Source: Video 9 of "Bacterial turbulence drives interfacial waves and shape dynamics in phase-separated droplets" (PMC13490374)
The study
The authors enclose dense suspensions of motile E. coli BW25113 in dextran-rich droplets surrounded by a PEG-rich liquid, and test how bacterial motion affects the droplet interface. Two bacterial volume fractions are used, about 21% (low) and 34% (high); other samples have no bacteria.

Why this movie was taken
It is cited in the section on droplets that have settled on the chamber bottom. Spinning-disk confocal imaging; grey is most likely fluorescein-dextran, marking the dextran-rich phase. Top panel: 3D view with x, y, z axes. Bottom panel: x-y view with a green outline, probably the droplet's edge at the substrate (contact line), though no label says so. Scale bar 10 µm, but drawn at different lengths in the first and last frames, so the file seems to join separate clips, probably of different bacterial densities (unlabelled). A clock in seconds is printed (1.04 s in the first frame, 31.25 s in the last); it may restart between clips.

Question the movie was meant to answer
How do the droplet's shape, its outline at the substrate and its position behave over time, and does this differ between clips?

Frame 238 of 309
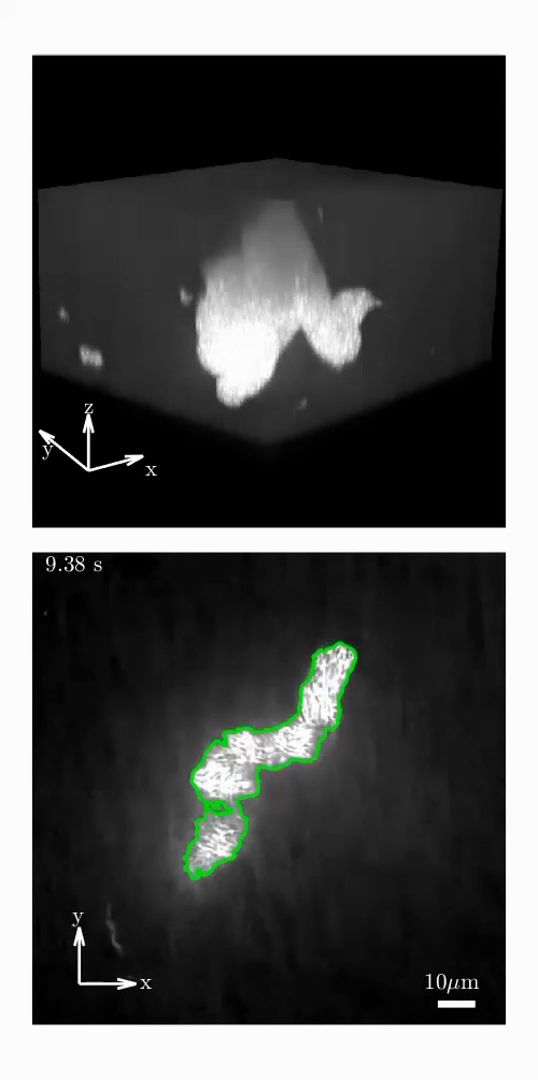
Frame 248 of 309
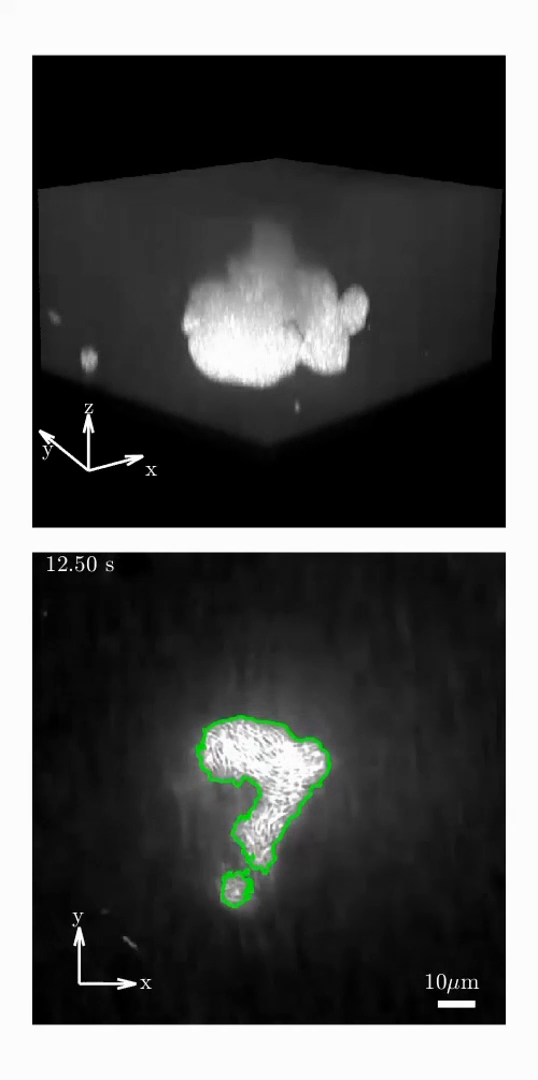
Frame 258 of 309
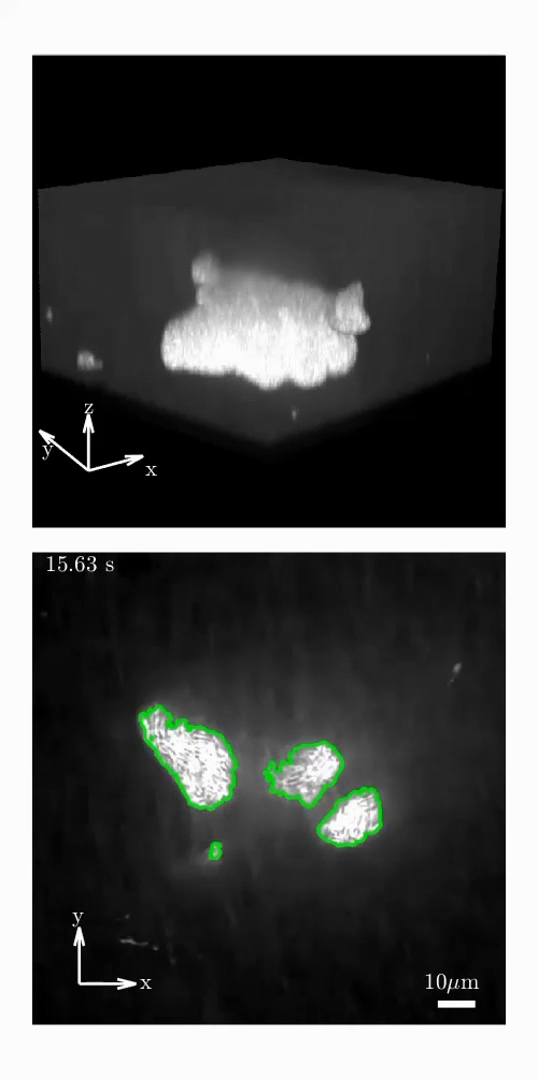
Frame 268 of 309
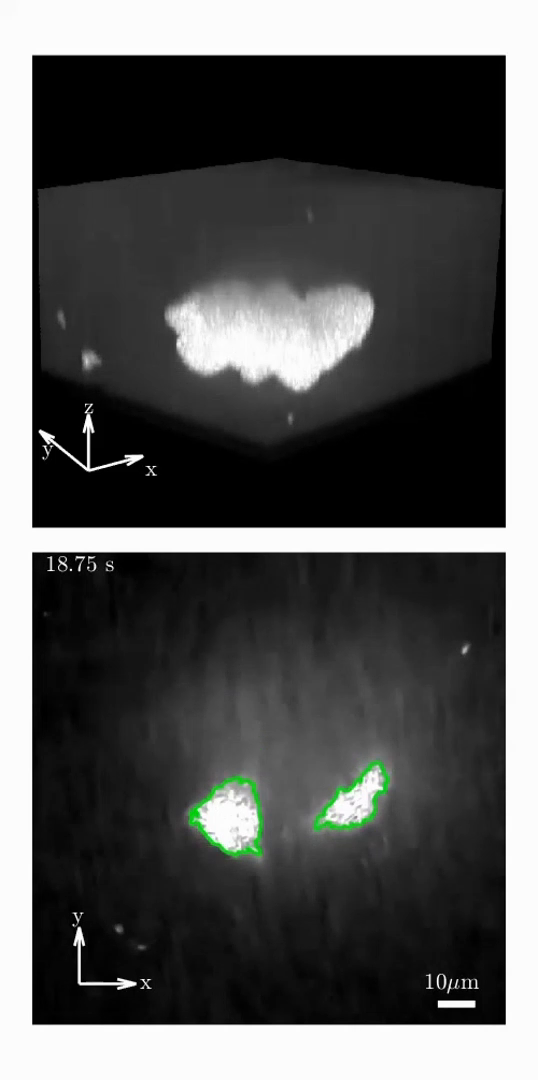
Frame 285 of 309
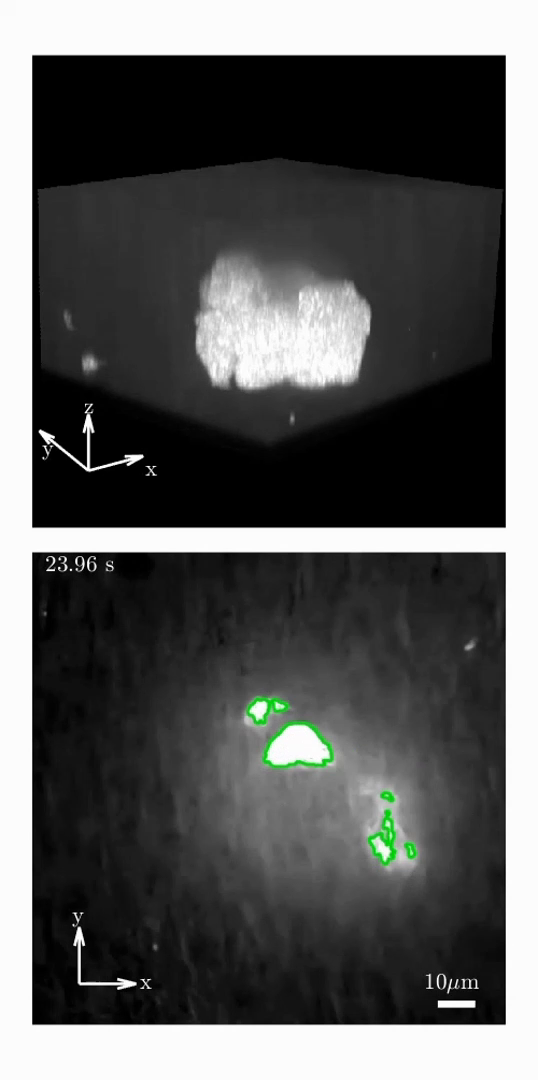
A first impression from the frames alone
The detached filament turns, bends and seems to reappear as an arc after looking broken into specks. The filament is steep and nearly straight at 7.29 s, sinuous at 9.38 s, oblique at 11.46 s and closer to horizontal by 13.54–15.63 s. At 18.75 s only specks remain, but at 20.83 s a continuous curved line roughly 8 µm long lies at nearly the same place, and specks are seen again by 28.13 s. This weakens the earlier reading that tension broke it irreversibly into beads. A flexible thread that moves in and out of the imaged plane would look like specks at one moment and an arc at another. Tension should bead and round off a passive liquid thread at low Reynolds number, so the thread may be stiffened or driven by one or a few enclosed cells. E. coli enclosed in lipid vesicles are known to extrude and propel membrane tubes, but a membrane-free dextran thread doing something similar would be less expected. A second thread drifting into view, or a flow from the moving drop turning a passive remnant, would also fit.

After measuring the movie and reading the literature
Shed droplet thread turns, then shows as specks
In one filmed event, a hair-thin thread left behind when a bacteria-filled droplet pulled a foot off the glass turned and bent for several seconds, became bright specks, and briefly showed as two faint arcs, most simply because a moving remnant was seen in a single optical slice.

When a droplet packed with swimming E. coli pulls a foot off the glass, it leaves a thin thread. The first reader saw this thread turn, seem to break into specks, and come back as an arc. What cannot be tested should come first: there is no z-stack, no view of cells inside this thread, no flow measurement and no non-motile control. This is one remnant in one clip.

The sequence is real. The clip has 30 true samples 1.04 s apart. The thread tilts from 15 to 80 degrees between 9.4 and 15.6 s, becomes two to four specks at 16.7-19.8 s, and an 8.6 um arc appears in a single sample at 20.8 s. The arc has a second, shorter line beside it; both fade within two samples.

While specks form, summed signal holds and peaks brighten, as for material gathering or standing upright. At the arc the signal falls to 23-60% and later partly recovers. This fits material leaving and re-entering the slice. A small dash elsewhere stays visible throughout, though it also dips at 21.9 s; their signals correlate weakly (r = 0.29), so a small shift of plane or exposure may add to the effect. The reader's caution is right: specks in one slice do not prove irreversible breakup. Nor does the arc disprove breakup, since separate spots persist from 24 to 31 s. A different object arriving remains possible, about 15%; the 3D panel could not decide.

Movie 8 shows free threads in 3D rendering. One detaches near 19.9 s, stays a bent line about two seconds and is in pieces by 23.4 s; another contracts to a blob. The same detector finds free threads in 11 of 35 samples there and in 0 of 105 of low-density Movie 2, which matches their being a high-density feature.

With the measured tension and viscosities, plain dextran thread should bead in roughly a tenth of a second (inference). Lasting seconds suggests packed cells, which the authors outline in an attached filament. Whether cells drive the turning is untested; the unrelated dash turns nearly as fast (8 against 10 degrees per second).

The source paper already reports that filaments detach, retract or break, and contrasts them with vesicle tubes, the nearest known case. What is left is the motion of a remnant after release: a small detail worth following in full stacks with labelled cells.

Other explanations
1. Different object at 20.8 s, about 15% (inference). FOR: the arc is dimmer (peak 44) than the preceding specks (99-184); short bright dashes are common in Movie 8 and one enters this clip at 15.6 s; a compact speck in the 3D panel sinks about 18 px between 9 and 21 s and reaches the bottom level near 20.8 s. AGAINST: both lines lie beside the 19.8 s specks. The 3D speck cannot decide: calibration only to about 15 px; r = -0.40 horizontal, +0.78 vertical.
2. Truly separate cells or cell-sized droplets tumbling between dot and dash, about 15%. FOR: 2-5 spots from 24 to 31 s. AGAINST: 8.6 um is long for one cell (established knowledge).
3. Small change of slice or exposure, about 5% alone. FOR: the SI takes the contact line from the first bright slice, and the dash dips at 21.9 s. AGAINST: at 20.8 and 22.9 s the dash is bright (8105, 7163) while the remnant is dim; r = 0.29.
4. For the turning only: passive rotation by flow from the moving drop. Not excluded. The right-edge dash turns about -20 to -89 deg from 19.8 to 28.1 s (8 deg/s, against about 10 deg/s), so the turning is not special; the dash may hold a cell.
5. Thermal rotation: a 10 um rod would turn only several degrees in 6 s (inference); unlikely.
6. Repeated or spliced frames: rejected.

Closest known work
PMC13490374 (source; opened): same system; bacteria-aligned filaments that detach or break, with a free-looking bent thread in Movie 8 / SI Fig. 35. Left over: the motion of a remnant after release, and shedding by a foot withdrawing from glass (1 event).
PMC9407364 (opened, passages): E. coli extrude cell-filled lipid tubes that become helical and propel the vesicle; pearling in thicker tubes; a tube looks blurred through limited depth of focus. Same: cell-filled thin moving tube. Differs: membrane-bounded, attached to the vesicle. The source SI itself draws this contrast.
PMC10133263, PMC8046813 (abstracts only, not opened): kinesin-driven dextran/PEG droplets; filament breakup on a surface. Context only.

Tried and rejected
3D panel as a z check: inconclusive. Frame repetition: rejected. Global brightness loss: not the whole cause, but the dash dips at 21.9 s, so my first wording was too strong. First Movie 8 skeleton lengths were cut by the crop; discarded. First detector run returned no output, rerun as; its lengths are split by masking, so only presence is used. Six literature searches gave no closer case in the results shown.

